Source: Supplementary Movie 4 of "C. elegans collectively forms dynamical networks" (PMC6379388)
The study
The authors grow very large numbers of C. elegans on dog food agar medium, which keeps them in the dauer state (a starvation-like larval state induced by crowding). They film how crowds of worms move on surfaces and test outside conditions (substrate, humidity, worm density) and worm motility, alongside a simple computer model.

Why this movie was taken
It belongs to the humidity experiments. Worms that have climbed onto the inside of a Petri plate lid are imaged from above the lid. In the described method, the plate bottom is warmed from 23 to 26 °C at about 1 °C per min, so that water evaporates from the agar and humidity inside the plate gradually rises. The strain is not stated for this movie; it is probably wild type. No fluorescent marker is described; worms appear pale on a grey background. Single panel; clock in minutes, 0.0 to 44.7; scale bar 1 mm; playback 300 times real time. The clock time at which warming starts is not stated.

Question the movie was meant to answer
How are crowded worms on the lid arranged, and how do they move, as the humidity around them changes?

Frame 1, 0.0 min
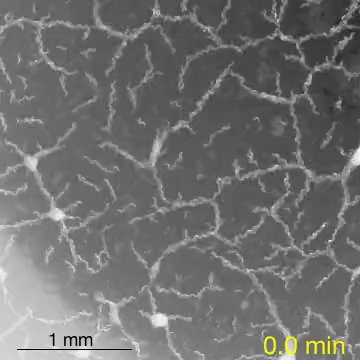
The system is a crowd of C. elegans, probably mostly dauer larvae, that have climbed from the agar onto the inside of the lid. Each dauer is a thin, non-feeding dispersal larva, roughly 0.4-0.5 mm long, that crawls by passing bends along its body. On a bare surface, a worm carries a thin water film. Where two wet bodies touch, surface tension can pull them side by side, while their own undulation drives them along or apart. Worms that collide can therefore align and travel together, and bundles can form without any leader or long-range signal. Raising humidity should change how much water coats the worms and lid, and so test how moisture affects this balance between sticking and crawling.

At the start, the crowd is already organised into a partly connected network. Worms are joined into branching bundles, many several bodies wide, that enclose nearly empty compartments about 0.5-1 mm across. The compartments still contain short, wavy strands, probably single worms or small groups, and several bundles end freely. At some junctions worms are packed into dense, bright knots, perhaps piled or hanging from the lid in groups. One frame cannot show whether worms are streaming along the bundles or resting in them.

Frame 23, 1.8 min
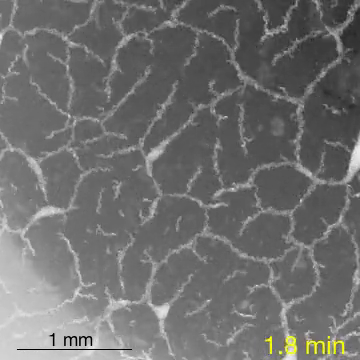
The worms are actively crawling, so the network is a moving traffic pattern that keeps rebuilding itself. Within tens of seconds, bundles detach, extend, swing and rejoin. One strand bordering a large compartment at the right is intact at first, has opened a wide gap by 0.6 min, regrows from its upper junction by 0.9 min and is bridged again by 1.2 min. Worms probably leave along one arm while others arrive and are captured by the wet surfaces of those already there, so a bundle can outlast its individual members.

The dense knots turn over more slowly. The two at the left stay near their original sites but stretch from compact, star-shaped hubs into elongated swellings along bundles, as if neighbouring bundles were pulling on them or worms were spreading out along them. By 1.8 min, more bundles at lower right join into closed compartments, though free ends and loose strands remain. With the warming time unknown, this could be ordinary turnover and cannot be credited to humidity.

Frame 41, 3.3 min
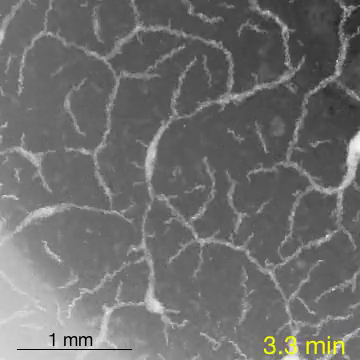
The crowd is remodelling towards fewer, larger compartments, because bundles swap partners and open faster than new walls close. At upper right, one bundle joins the network's left and right sides through most of the interval. By 3.3 min its left arm has let go and ends freely, while the right-hand arms now run into each other. The closed compartments at lower right have also opened, so the closure I noted at 1.8 min was temporary.

Bundles also seem to zip together. Two arms that diverged close to the central knot now part about 0.4 mm further along, and the knot has become a long, smooth swelling within a single bundle. Capillary attraction would favour such merging by increasing body contact, while crawling supplies worms and breaks weak links. The main knots stay near their sites, so they probably act as slow reservoirs. This trend is short, and a humidity effect remains unproven.

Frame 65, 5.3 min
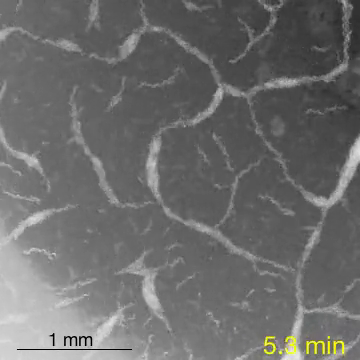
The crowd is coarsening: worms are being gathered into fewer, thicker and smoother bundles, and many fine side branches are disappearing. Part of this comes from weak links dropping out. At lower right, a small loop below the thick right-hand bundle narrows from 4.0 min, but its two sides do not zip together. The inner side comes loose at its upper end around 5.0 min and by 5.3 min lies apart as a free strand, while the outer side has thickened into a single bundle. Worms in a thick bundle have more wet neighbours to hold them, so it probably keeps and gains members while a thin side link loses its grip.

Bundles also still swap partners. The strand that joined the upper and lower right-hand bundles breaks near its top by 4.0 min and soon detaches altogether. A side branch from the same lower junction has meanwhile lengthened, and it reaches the upper bundle by 4.5 min, roughly half a millimetre from the old contact. The link is therefore replaced by different worms rather than repaired. The upper-right gap I noted at 3.3 min was temporary, closing by 3.7 min.

New spindle-shaped swellings appear along bundles at upper left, and the lower-central knot loses its link to the main network. Worms are therefore probably concentrating into local aggregates. Rising humidity could favour this, but the unknown warming time leaves the cause open.

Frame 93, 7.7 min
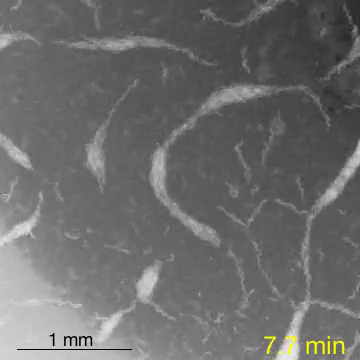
The network is now losing its connectivity: bundles are pulling apart at their thinnest links and becoming separate, tapered aggregates. Links only a worm or two wide probably fail when one member crawls off, whereas thick bundles hold many mutual contacts. In the right-hand compartment, the slender cross-strand detaches repeatedly and by 6.9 min has split into short pieces, likely single worms or small groups.

The central bundle separates from the upper junction at 5.7 min and rejoins by about 6.2 min. The upper-left bundle lets go of that junction by 6.3 min, just as another strand arrives from above and takes its place. Only when this replacement also releases, by 6.9 min, does the junction smooth into one broad arc. The upper-left bundle's tail touches the arc again at 7.4 min, but lets go within seconds. The arc loses its lower link by 7.2 min and its upper-right link by 7.7 min, ending free at both ends. The left-hand strand detaches and shortens into a compact spindle, which later extends a thin tail, so its worms remain mobile.

Compartments are therefore opening as well as enlarging. Wetter surfaces strengthening cohesion could explain this, but slower crawling or worm loss are not excluded. New bridges still form, including one linking the lower-central knot to its neighbour.

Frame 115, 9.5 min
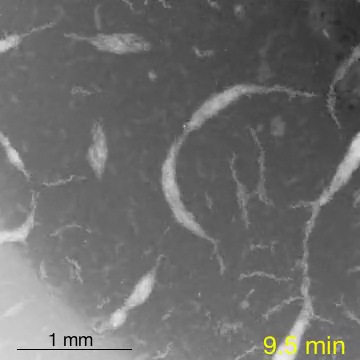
Detached bundles are now rounding up into compact spindles, as worms at their tips slide inward or leave. The upper-left bundle shortens from about 1.4 to 0.75 mm and becomes slightly thicker. The spindle below it loses its tail by 8.9 min and ends about 0.5 mm long, roughly one dauer length, so its worms probably lie side by side. This packing maximises wet contact between bodies, so capillary cohesion would favour it, although the bundle's shedding of worms could also shorten it.

Aggregates still reach one another through thin tips, but these contacts are brief. The central arc touches the upper-right bundle around 8.6-8.9 min, then separates again by 9.2 min. Inside its compartment, loose strands, probably few-worm groups, join side to side and briefly link to the right-hand bundle before that link breaks. The lower-central knot instead loses its side arm and lines up with its neighbour as a double swelling. Worms remain mobile throughout, so lost motility does not explain the fragmentation; rising humidity remains plausible but unproven.

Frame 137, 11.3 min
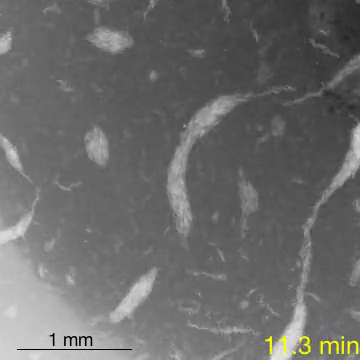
Worms are condensing into shorter, broader aggregates. The upper-left bundle shortens from about 0.75 to 0.4 mm, the spindle below it from 0.5 to 0.35 mm, and both widen, so shedding alone cannot explain their rounding; worms probably slide inward or stack. The smaller spindle is now shorter than a straight dauer, so its worms must be bent or tilted off the lid, not simply lying straight side by side as I suggested at 9.5 min.

Fusion feeds this compaction. Inside the central compartment, two loose strands zip together by 9.8 min. A side branch of the right-hand bundle detaches and lies beside them at 10.4 min, and is probably absorbed as that flank bulges by 10.7 min. The lower-central double swelling also merges into one rod.

The central arc still reaches its neighbours with thin tips, but cannot hold them. Its upper tip rejoins the upper-right bundle at 9.8 min and is free again by 10.2 min. At that moment its lower tail meets a side branch growing out of the lower-right bundle, making a complete bridge that lasts only about ten seconds and has broken by 10.3 min. The lower tail then withdraws into a blunt end, and the arc's narrow waist fills. Cohesion increasingly outlasts bridging, consistent with, but not proof of, rising humidity.

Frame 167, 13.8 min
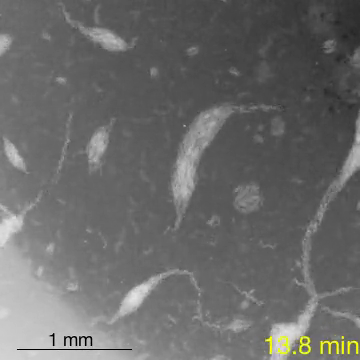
The worms are splitting between two behaviours: isolated groups curl into discs, while larger aggregates send out exploratory arms. The small aggregate inside the central compartment loses its tails by 11.7 min, then alternates between oval and round before settling as a disc about 0.25 mm across. Its internal banding now curves, so its worms, longer than the disc is wide, are probably bent around one another, perhaps confined by a shared water film. Several loose strands also shrink to small clumps or rings, as if single worms or small groups were coiling.

The central arc thickens and shortens, draws in its upper tip, then regrows it by 13.8 min. The lower-central rod forks at 12.6 min and extends an arm almost 1 mm long, reaching a small neighbouring clump. That exceeds one dauer's length, so worms must be following end to end or overlapping. New arms also leave the left-hand bundle and right-hand junction. This renewed reaching weakens my suggestion that cohesion was steadily overtaking bridging; the humidity effect remains unproven.

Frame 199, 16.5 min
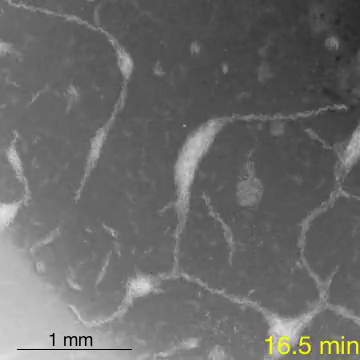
The crowd has reversed course: worms are streaming out of the compact aggregates and rebuilding a network. The upper-left bundle and the spindle below it both send out thin tips, which meet by 15.2 min. Their kinked bridge then smooths into one curve, probably as worms straighten and pack along it. The central arc's lower tail meets the lower-central rod's arm by 15.5 min, and that arm reaches the lower-right knot by 15.8 min. The arc narrows as its tails lengthen, so its worms probably supply them. Its upper tip joins the right-hand bundle around 15.4-15.6 min but releases by 15.8 min.

The disc opens on contact. A side strand of the right-hand bundle touches it at 15.1 min, and within about 15 seconds the disc is drawn out into a spindle about 0.5 mm long, while the strand lets go of its own bundle and stays with the disc. The disc's footprint grows by about a fifth, so it has probably gained the strand's worms. It then puts out a tail from the opposite end and partly rounds again. Its worms were therefore confined but motile, and an arriving file may have given them an edge to follow.

This reversal weakens my suggestion that rising humidity drove the compaction: compaction may have preceded effective humidification, with added moisture now loosening capillary grip. Warmth speeding crawling is another possibility.

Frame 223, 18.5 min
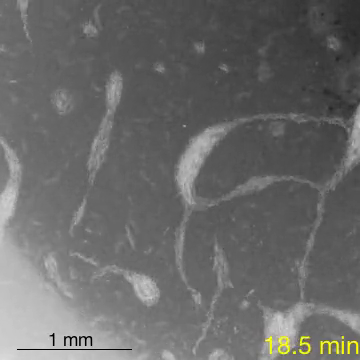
The worms are rebuilding connections on one side of the network while losing them on the other, so the re-expansion I noted at 16.5 min is not a uniform change. The coiled disc unwinds: it becomes oval by 17.2 min, grows a tail by 17.5 min, and by 18.2 min bridges the central arc and the right-hand bundle. That span, about 1.2 mm, exceeds two dauer lengths, so several worms must overlap end to end. Coiling was therefore reversible; once some worms reached outward, the others probably straightened and followed along wet bodies. The arc's upper tip also joins the right-hand bundle, closing a loop.

Elsewhere, the arm to the lower-right knot breaks, and the lower-central rod separates and contracts into a teardrop. The upper-left bundle loses its upper tether by 17.8 min, and its freed end rounds up. A small disc also persists beside it, so tight clumping and extension coexist. Local contacts may decide which occurs; a lid-wide humidity effect remains uncertain.

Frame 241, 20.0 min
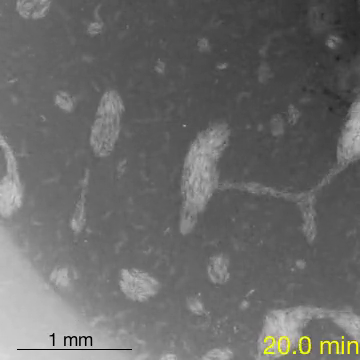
The worms have swung back to compaction, this time across nearly the whole field. Thin links fail within about half a minute: the central arc loses its upper connection to the right-hand bundle and the strand to the lower-right knot lets go, both by 19.0 min. The arc's lower tail briefly joins a neighbouring strand at 18.7 min, then withdraws to a blunt tip. The teardrop's arm likewise catches a freed fragment, breaks, and leaves an oval.

The arc widens from about 0.24 to 0.34 mm, and the upper-left bundle shortens from about 1 to 0.6 mm as its greatest width grows from about 0.16 to 0.27 mm. The upper-left bundle covers the same area throughout and does not dim, so its worms have only rearranged into a shorter, broader body, neither piling up nor thinning out. The arc's body covers more of the lid and dims a little as its tails draw in, so there some worms may also have spread into a flatter layer. One arc-to-right bridge survives and straightens, suggesting tension.

Such near-synchronous retraction weakens my suggestion that local contacts decide the outcome and favours a shared cue, perhaps moisture, though its timing remains unknown.

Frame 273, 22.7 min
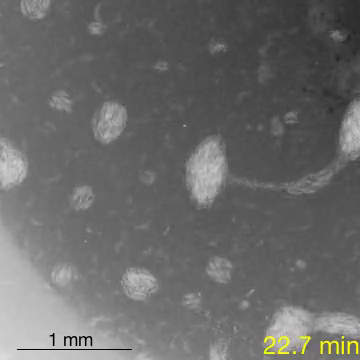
The worms are now rounding up like liquid drops, a shape that gives each more wet contact with neighbours and less exposed edge. The change is fastest up to 20.9 min: the teardrop-tailed group draws in to a disc about 0.2 mm wide, so its longer worms must be bent or tilted, and the left-hand aggregate loses its tail more gradually. The central arc shortens from about 1.0 to 0.65 mm and the upper-left bundle from about 0.6 to 0.4 mm, with little widening. Both footprints shrink by about a quarter while the aggregates brighten to match, so their worms are probably stacking into thicker layers rather than leaving; in the arc this reverses the slight spreading at 20.0 min.

The bridge's side arm folds into its junction, and the bridge breaks from the arc by 20.9 min. Its freed end then creeps out as a thin tip and reconnects by 22.7 min, so motile worms can still rebuild links. Separate discs barely shift, suggesting that crawling inside them gives little net travel. Shared moisture remains a plausible but unproven cause.

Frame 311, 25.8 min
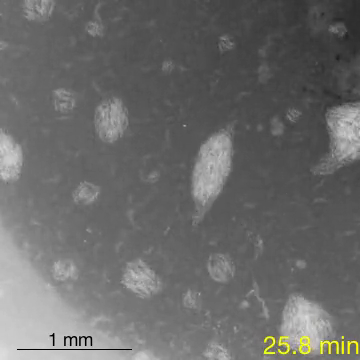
The worms are still mostly held in compact aggregates, but thin files can outcrawl the cohesion. The bridge loses its hold on the central aggregate by 23.7 min. Rather than snapping back, its freed arm thins, grows down towards the lower clumps and bends. By 25.3 min its outer part has left as a separate strand of roughly 0.7 mm, leaving a stub on the right-hand aggregate. The strand's leading end advances about half a millimetre in half a minute, then the strand splits in two near the lower-right aggregate. Worms probably stay in line by wet contact and following one another. This advance after breakage weakens my suggestion at 20.0 min that tension kept the bridge straight.

The lower-right aggregate draws in its side arm by about 24.7 min and becomes one broad mass. The central aggregate sprouts tails at both ends by 25.8 min, lengthening from about 0.65 to 1 mm, while the small discs stay nearly in place. Larger groups may therefore release worms more readily under the same lid conditions; humidity's role remains unresolved.

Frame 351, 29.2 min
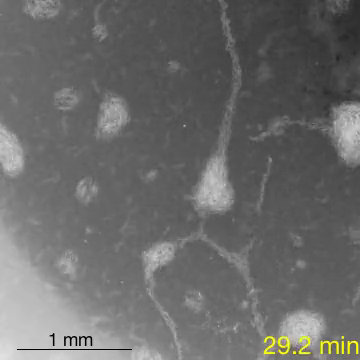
Files of worms are now linking the isolated aggregates into a branching network. The sharpest event is a burst. At 26.5 min the lower-right aggregate is compact with one short tail; five seconds later it bristles all round with short arms, and by 26.9 min these have drawn out into a few long files around a small, bright hub. Its neighbours do not burst with it, so the trigger was probably local, perhaps a surge of crawling or a sudden loss of cohesion. In the authors' light-stimulation experiments, activating worms also makes bundles branch and collapse.

Contact also seems to release worms held in discs. One of these files runs into a disc at 26.8 min; the disc stretches and by 27.5 min is part of a looped strand joined to the central aggregate. The central aggregate's lower tail reaches the neighbouring oval by 26.9 min. Its upper tail advances about 0.6 mm in half a minute, meets another disc around 28.1 min and continues beyond the field as that disc disappears. An arriving file probably opens a disc's closed edge, giving its worms a wet path to follow.

Untouched discs at the left persist, so my 25.8 min idea that group size governs release needs adding to: contact matters too. Links still fail: the lower-right hub sheds its arms and rounds up by 27.5 min, and the central aggregate's lower connection thins to a narrow neck. A humidity-driven loosening is possible, but unproven.

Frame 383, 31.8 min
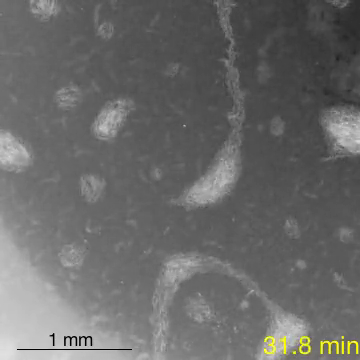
The worms are now concentrating traffic into a few thick, curved bundles while weak side links drop out. The central aggregate's neck fails by 29.6 min, and the kinked strand below it smooths into an arch that joins the lower-right aggregate. The oval on its left then spreads along the arch and the lower-right disc is drawn into a cone; the left limb widens from about 0.07 to 0.16 mm. Lengthwise streaks suggest aligned worms feeding in from these reservoirs, with wet contact smoothing the curve.

Loose pieces join end to end and part again. The right-hand aggregate's arm breaks from its base by 29.3 min and attaches to the central upper tail. Its outer end meets a free strand left over from the earlier loop, so by 29.5 min the two form one bent side arm. This straightens downward and breaks free by 30.2 min. Part of it probably curls into the small clump present by 30.9 min. The disc inside the arch meets a short strand at 30.9 min, elongates and rounds again, larger, by 31.7 min. Contact can therefore add worms to a disc as well as release them, which qualifies my 29.2 min suggestion. Isolated discs persist alongside the thickening bundles, so any humidity effect remains unresolved.

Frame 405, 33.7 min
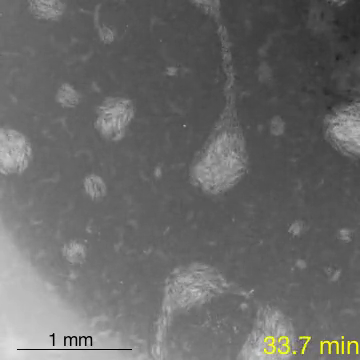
The worms have swung back to compaction, and the thick bundles I described at 31.8 min proved temporary, draining into rounded masses. The disc inside the arch stretches and touches the arch's left shoulder by 32.7 min, then is absorbed by 33.1 min. The shoulder swells while both limbs thin: the left narrows to about half its width, and the right is a thread by 33.3 min and parted by 33.7 min. Worms probably slid from the limbs into the shoulder, where they have more wet neighbours, leaving links too thin to hold.

The central aggregate does the same more gradually, losing its lower tip and becoming a teardrop about 0.5 mm wide as its upper tail thins. Unconnected aggregates also round up. The upper-left oval shortens from about 0.5 to 0.42 mm while widening from about 0.28 to 0.35 mm, and its footprint grows only about a tenth, so its worms have mainly rearranged into a rounder body. As at 20.0 min, such field-wide rounding hints at a shared cue, perhaps moisture, but its timing relative to warming is unknown.

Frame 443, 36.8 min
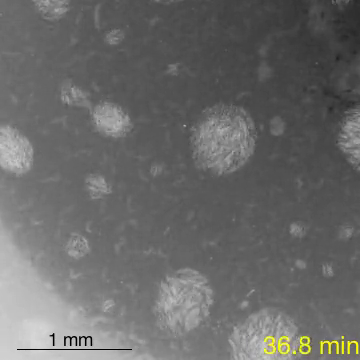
The worms have pulled almost every remaining bridge into separate, disc-like crowds, so compaction now includes the largest aggregates. The central aggregate's upper tail parts by 34.2 min. Its freed end swells into a blunt bulb and withdraws about 0.15 mm every half minute until it is absorbed by 35.7 min, while the main body shifts about 0.2 mm toward it. The arch's shoulder likewise loses its right tip first, then takes in its left limb over about two minutes.

Both become discs roughly 0.5-0.6 mm wide, broad enough for a dauer to lie straight. Streaks inside them change direction between frames, so worms probably keep crawling within a shared water film whose surface tension holds the edge.

The upper-left oval narrows and sprouts tips by 35.7 min, rounds, then joins a neighbouring disc by 36.8 min. The broadening I noted at 33.7 min was therefore temporary, and local contacts still matter alongside any moisture effect.

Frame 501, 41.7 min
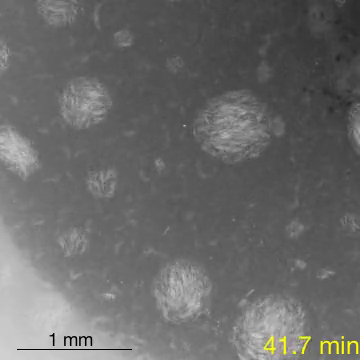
The worms have stopped bridging and now live in separate, crawling discs, which change shape but rarely send out arms. The upper-left pair completes the merger begun at 36.8 min. The neck fills within about a minute, but the joined mass does not settle at once: it is nearly round at 39.2 min, drawn out to about 0.57 by 0.33 mm at 39.5 min, angular for another minute, and a disc about 0.47 mm wide only from about 41.2 min. A shared water film would pull the outline smooth, while worms crawling inside keep deforming it.

The central disc tightens slightly by about 38 min, then broadens from about 0.57 to 0.65 mm without visibly absorbing another group, perhaps as its worms spread into a flatter layer. The similar-sized disc nearest it does not broaden, so a film swelling across the whole lid is not needed. In the central disc, mixed streaks become mostly parallel by about 40.2 min, and the whole disc drifts about 0.15 mm. Its neighbour and the merged upper-left disc stay less ordered, so crowding alone does not explain the alignment. Uneven pushing may move the edge.

One left-hand aggregate still stretches into a pointed spindle, but the near absence of arms for five minutes makes a sustained moisture effect more plausible, though unproven.

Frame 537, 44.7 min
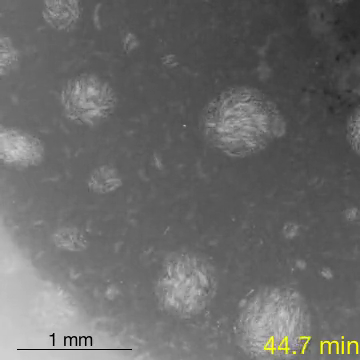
The worms end the movie held in separate discs, still crawling inside them, but no longer building a network. For three minutes no arms extend and no large discs fuse. The central disc keeps its bodies mostly parallel through its middle, with less order at the rim, while it shifts only about 0.06 mm with its edge against a small stationary patch. Its neighbour also becomes more parallel for about a minute, around 42.7-43.7 min, but along a different direction, and then loses this order. Alignment is therefore set within each disc and can be temporary. The central disc does not widen further, so the spreading I noted at 41.7 min was not continuous.

Smaller groups rearrange most visibly: the left-hand spindle shortens and swings round into an oval, and two tiny upper discs open into a few roughly parallel bodies. Their worms are therefore still motile, and paralysis does not explain the lost bridges.

A thicker shared water film would probably confine whole groups at its edge instead of binding worms into bundles. The late persistence of discs fits sustained moisture, but the earlier reversals and the unknown warming time leave humidity unproven as the cause.

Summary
Crowded C. elegans, probably dauer larvae, crawl on the lid by undulating. Water films probably pull touching bodies together, while crawling stretches, breaks and rebuilds their contacts. At 0.0 min the worms form a branching network of bundles around compartments about 0.5-1 mm across. Bundles swap partners, thin links drop out, and compartments grow and open (3-8 min). By 9.5 min, many have become separate arcs and spindles, and by 13.8 min some small groups have curled into discs.

The change is not one-way. Worms stream out and reconnect at 15-18.5 min, retract across most of the field at 19-21 min, then send out files again at 25-32 min, including one aggregate that bursts into radiating arms within five seconds at 26.6 min. Thick bundles, such as the arch at 31.8 min, drain into rounded masses by 33.7 min. After about 37 min few arms form. At 44.7 min the worms sit in separate discs up to about 0.65 mm wide, still rearranging inside, so confinement explains the lost network better than paralysis.

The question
The movie answers partly. It shows clearly how arrangement and movement change: a fine, connected network of rebuilding bundles (0.0 min) becomes fewer, thicker aggregates (9.5 min), reconnects temporarily (18.5 and 31.8 min), and ends as isolated discs with crawling inside but little net travel (44.7 min). If humidity rose throughout, the overall trend fits wetter films joining worms into larger groups and finally holding whole crowds at their edges. The authors' companion movie of a lid with humidity changed in the same way repeats the order: fine network, thick bundles, a spell of re-branching at about 18-21 min, then broad rounded masses. Their network on glass still looks like a network after 80 min, so elapsed time alone need not produce discs, though that surface differs. Humidity is not shown here, the start of warming is unknown, and this movie has no constant-humidity control on a lid. Warmth and worms entering or leaving the field remain alternatives, and the reversals argue against a simple steady response.

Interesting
First, compaction and reaching alternate, with near-synchronous retractions around 19-21 and 33-34 min. A shared cue, such as fluctuating moisture, could drive them, or the crowd may cycle by itself. The burst at 26.6 min is local, so not every reversal is shared. The pattern is clear, the cause uncertain. Logging humidity and temperature at the lid, with constant-humidity controls, would separate these.

Second, an arriving file seems to open a closed disc (15.1, 26.8 and 28.1 min), while many untouched discs persist. Contact is not the only route, since the first disc rounded again and then elongated from about 17.2 min before anything visibly touched it; and at 31.8 min contact left a disc larger. A file may offer a wet path out, or bring worms in. I am moderately sure of the association, but examples are few. Bringing files to chosen discs and tracking labelled worms would test it.

Third, worms in the central disc become mostly parallel by about 40.2 min, and the disc drifts. Neighbouring discs are mostly less ordered, so crowding alone is not enough; disc size, film shape or chance may decide. Uneven pushing may move the edge. Alignment is clear; the link to drift is a guess. Orientation and flow tracking, with slow-moving mutants as comparison, would test it.

